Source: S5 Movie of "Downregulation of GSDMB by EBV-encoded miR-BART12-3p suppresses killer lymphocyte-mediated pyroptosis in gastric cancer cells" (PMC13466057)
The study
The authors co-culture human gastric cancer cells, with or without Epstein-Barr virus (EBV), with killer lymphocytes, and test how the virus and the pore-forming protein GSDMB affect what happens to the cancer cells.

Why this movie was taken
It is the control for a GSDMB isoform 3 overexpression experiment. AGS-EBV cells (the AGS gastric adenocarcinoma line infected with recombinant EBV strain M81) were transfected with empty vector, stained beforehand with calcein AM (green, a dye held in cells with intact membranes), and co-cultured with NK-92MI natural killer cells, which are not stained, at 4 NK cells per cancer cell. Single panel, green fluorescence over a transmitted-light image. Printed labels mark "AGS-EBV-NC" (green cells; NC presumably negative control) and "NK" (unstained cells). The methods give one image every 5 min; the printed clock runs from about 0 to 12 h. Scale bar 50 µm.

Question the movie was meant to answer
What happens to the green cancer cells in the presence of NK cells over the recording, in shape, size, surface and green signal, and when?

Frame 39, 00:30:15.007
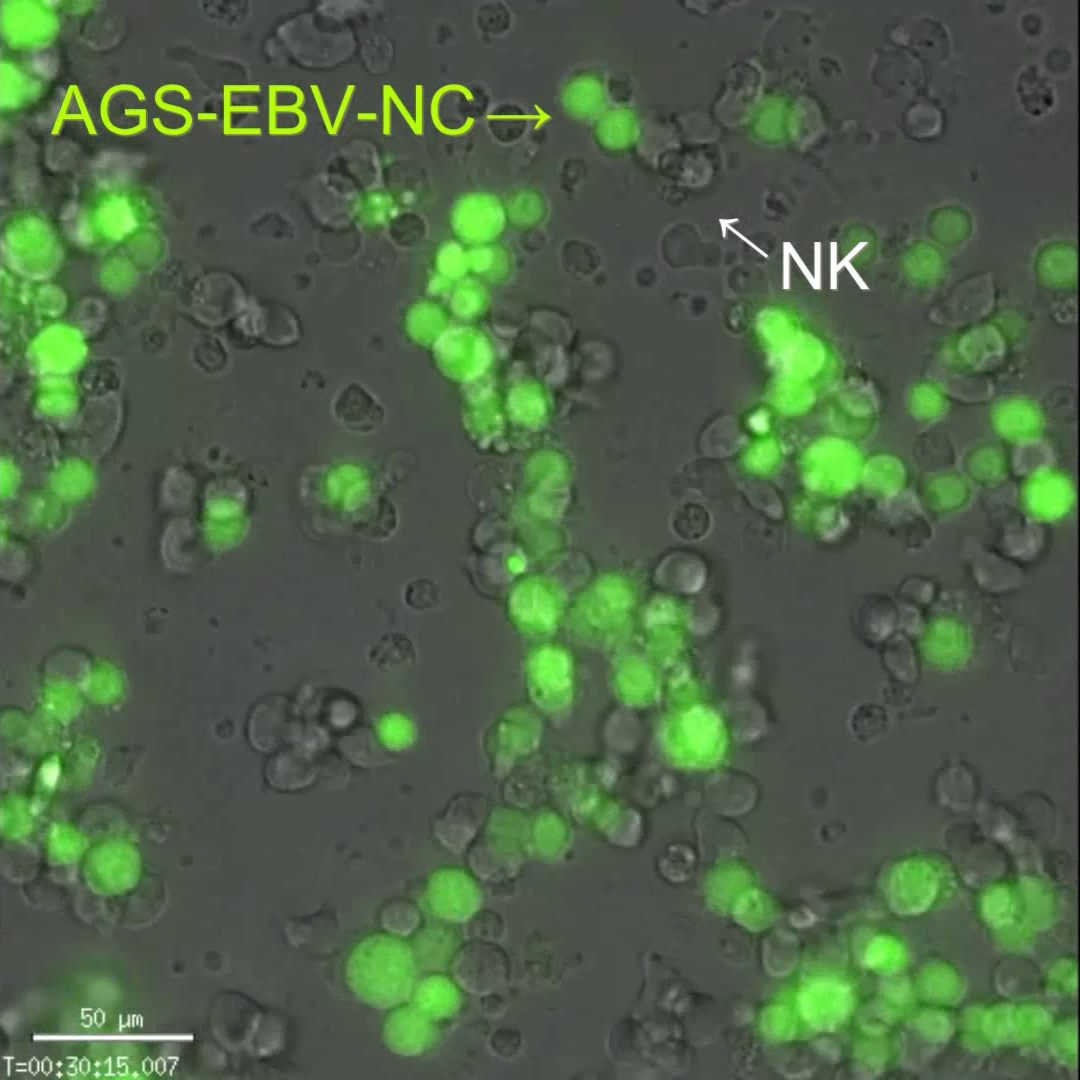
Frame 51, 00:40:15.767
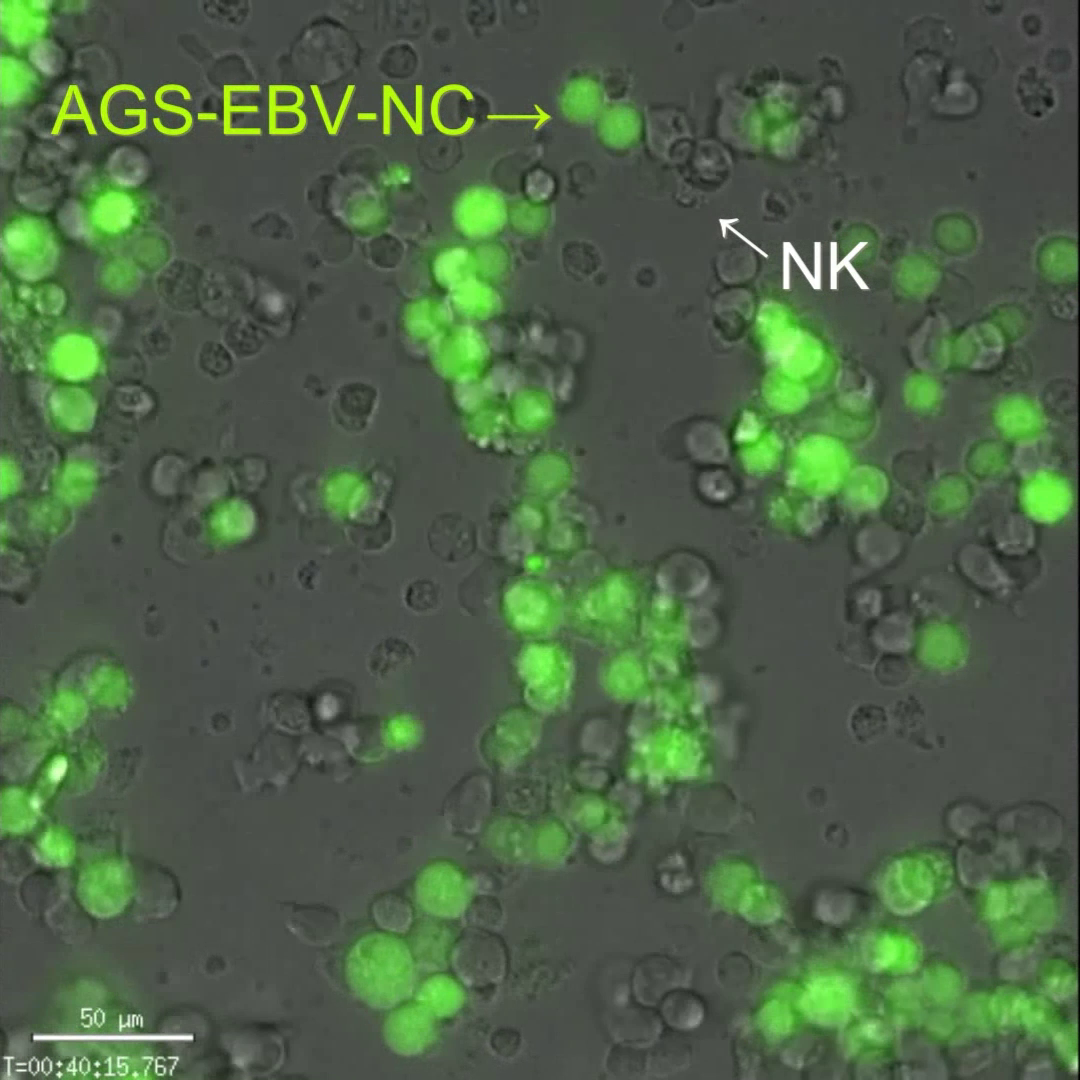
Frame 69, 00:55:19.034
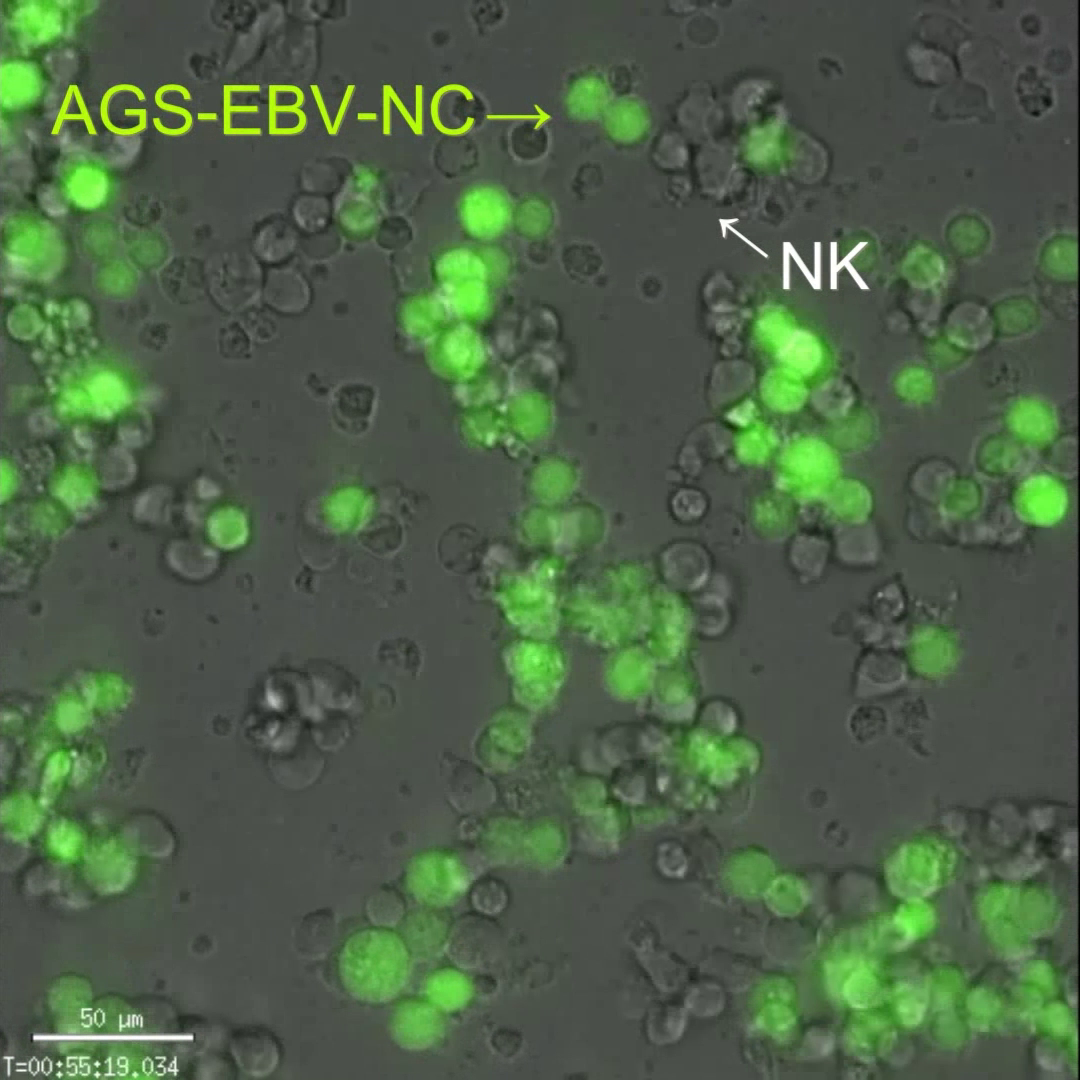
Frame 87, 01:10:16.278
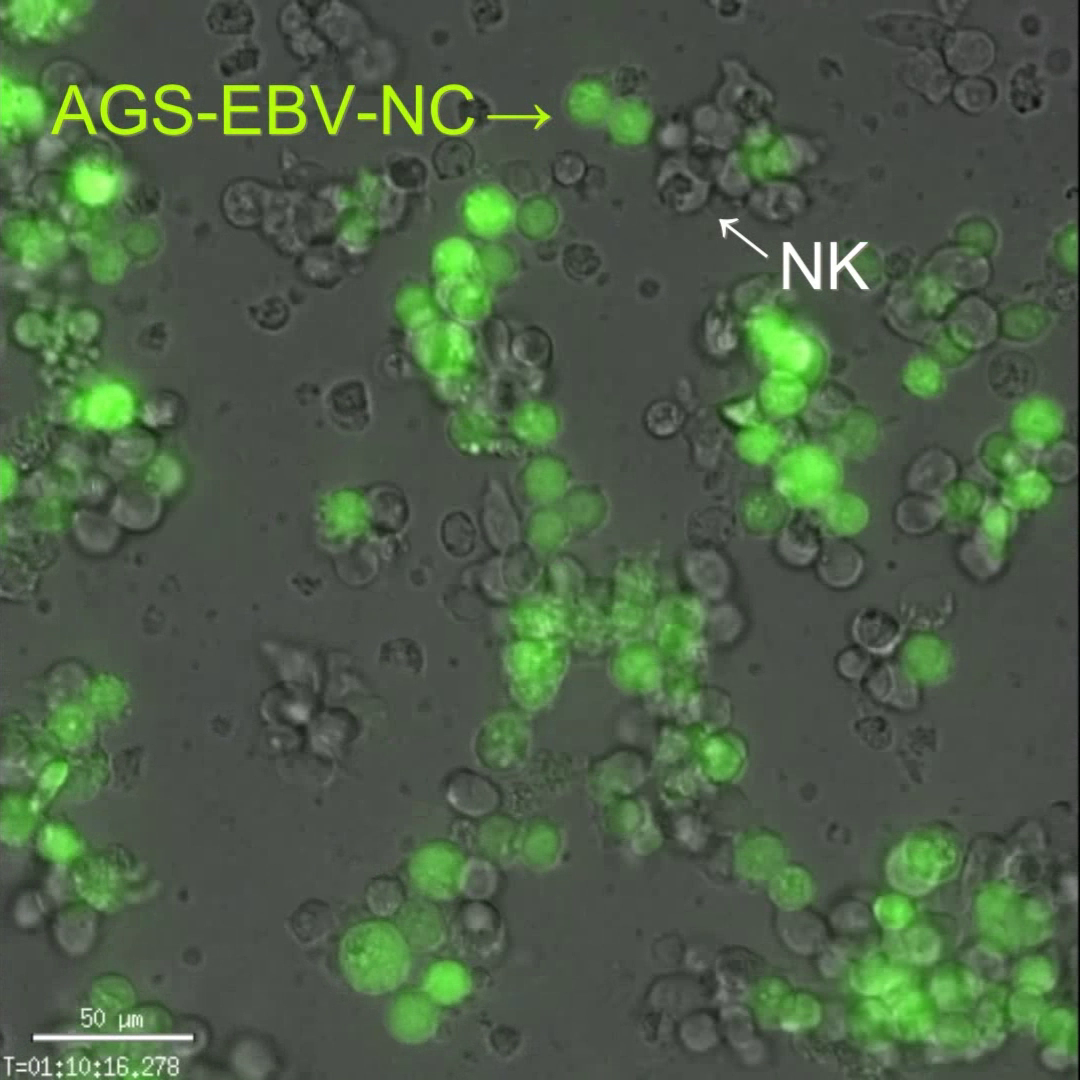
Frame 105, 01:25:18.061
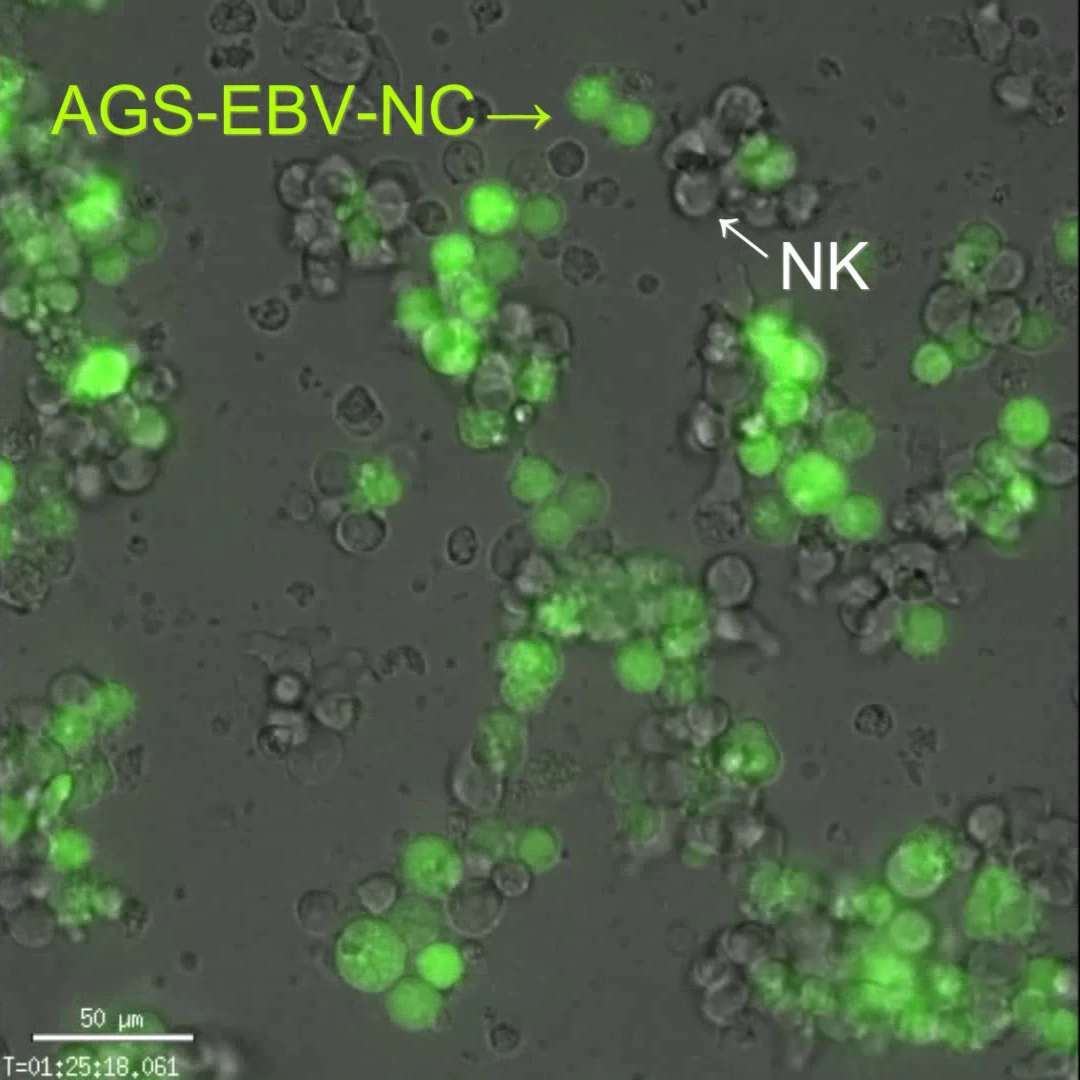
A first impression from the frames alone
A massively blebbed cancer cell re-forms a smooth, calcein-tight sphere within about an hour. Seen: the cell goes from smooth to a cluster of labelled blebs at 35-40 min, condenses at 60-65 min, and is a smooth, evenly labelled sphere about 16 µm across by 90-95 min, down from about 22 µm. Known: granzyme/caspase blebbing usually proceeds to fragmentation, but sublethal perforin hits can be repaired and late caspase activation can be survived. Inference: the cell is either recovering with volume loss or held in a stalled apoptosis. Continuity of one cell between 55 and 85 min is probable, not proven. If the bleb phase can reverse, scoring blebs as death would overcount killing in this assay.

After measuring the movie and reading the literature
Blebbed cell re-rounds, loses dye hours later
One cancer cell among killer cells broke out in blebs, lost more than half its green dye, rounded up again into a smaller smooth sphere that stayed green for about ten hours, and then lost its remaining dye within five minutes and turned into a dark remnant, which looks more like a slow death than a rescue.

What is missing comes first. No caspase, annexin or dead-cell marker, z-stack or NK-free control exists for this cell, so how it died is inferred. The full sequence was seen in 1 of 5 blebbing cells followed in close-up, with one partial candidate in S11. It appeared in full in none of four other movies.

The event itself is real. At 30 min the cell is a smooth green ball of about 22 µm. At 35-50 min it is a mass of lobes and blebs among NK cells. By 60-65 min it is a compact body of about 15 µm with granular green debris beside it. A pale shell spreads round this core, giving a two-lobed body at 85 min and one smooth sphere of about 16 µm at 90-95 min. These are separate 5 min images. Steps through the change are smaller than the cell and no neighbour vanishes, so it is very probably one cell; a single focal plane cannot prove it.

It was not unharmed. About 60% or more of its green went, relative to a control area. Against a tight membrane throughout, 31% of the green present at 65 min was lost by 95 min while the control hardly changed. That may be shed debris or a leak that later sealed. 'Dye-tight' holds only from about 95 min.

From 135 to 580 min its green fell no faster than the field's brightest pixels, an imperfect bleaching control. The interior turned coarse and it never spread or regrew. Between clock 11:30 and 11:35 its green dropped in one step, while neighbours kept theirs, and a dark granular remnant stayed in place.

The best reading is apoptosis that stalled as a membrane-bounded body and lysed about ten hours later (about 65%). Recovery followed by a later lethal hit remains possible (about 20%). The authors' flow plot, of another AGS-EBV population, shows dying cells at 4 h mostly annexin-positive but dye-excluding, which fits. Fading in the isoform 3 movie was much faster, but measured in fixed windows.

The paper reports blebbing and apoptotic bodies; I found no mention of re-rounding or late dye loss. Its score sets blebbed cells and survivors together as non-pyroptotic, so reversible blebs would not inflate that plot. Fig 4C does not clearly mark this sphere.

Recovery from blebbing, repairable killer-cell damage and blebbing followed by lysis are published. What is left is one cell with an unusually long interval: a modest case of known biology.

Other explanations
1. True recovery (repair or anastasis), then killed later (about 20%). FOR: smooth outline, green for 10 h, NK cells nearby, loss of green during re-rounding compatible with a leak that was sealed. AGAINST: mass never regained, coarse interior, no second bleb phase seen before the end.
2. A different cell replaced the blebbed one (about 10%). FOR: single plane, crowding. AGAINST: small steps, two-lobed intermediate at 85 min, no candidate cell disappears.
3. Gasdermin-type ballooning (about 5%). FOR: pale shell at 70-85 min, green falling meanwhile. AGAINST: in S6, green at three sites fell to background-like levels by about 65 min, 80 min and 2:15, against 11:30 here. This comparison is weak: S6 sites were fixed windows, so part of each fall may be movement, and exposure may differ.
4. Measurement artefacts: clipping, chroma blur, focus and bleaching affect numbers, not the sequence seen in the red channel. Virus-encoded GFP in the green signal is possible (recombinant M81 commonly carries GFP, recalled, not checked; a search of the paper for 'GFP' gave no such statement), which would make green a weaker test of membrane integrity.

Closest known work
NEAREST OPENED: PMC6170572, review of anastasis: blebbed, shrunken and even fragmented HeLa cells regain normal shape once the stimulus is washed out. Same: blebbed to smooth. Differs: stimulus removed and recovery shown; here NK cells stay and the one cell ends by losing its dye.
PMC8410835 (opened): sublethal, repairable cytotoxic T cell damage with about 57 min half-life that adds up to death. No bleb reversal in the passages read.
PMC11956947 (opened): cancer persisters surviving T cell attack with residual caspase activity; population level, over weeks.
PMC8323222 (opened): NK killing scored as blebbing followed by lysis; no re-rounding stage in the passages read.
PMC12401683 (abstract opening only): apoptotic cells disassemble or go on to secondary lysis.
PMC4979437 (abstract opening only): 'blebbishield' spheres formed after apoptosis by cancer stem cells; here no transformation seen and the sphere lost its dye.
LEFT AS NEW: only the timing in one cell, a roughly 10 h smooth green sphere between NK-associated blebbing and final dye loss.

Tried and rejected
Radial half-maximum diameters were unreliable (11-15 µm against about 16 µm outline). The first brightness reference overlapped the target; of two replacements ref1 drifted out of its window and only ref2 was used, itself a group of cells that slowly dims (65 at 30 min, 53 at 90 min). The field's 99.5th percentile is not a clean bleaching control because it mixes living and dying cells; a dim isolated cell was too faint. A match between green kept and volume kept was dropped because early pixels are clipped. A second S11 cell that looked rough then smooth showed no clear blebs. The right-hand cluster was too crowded to score.

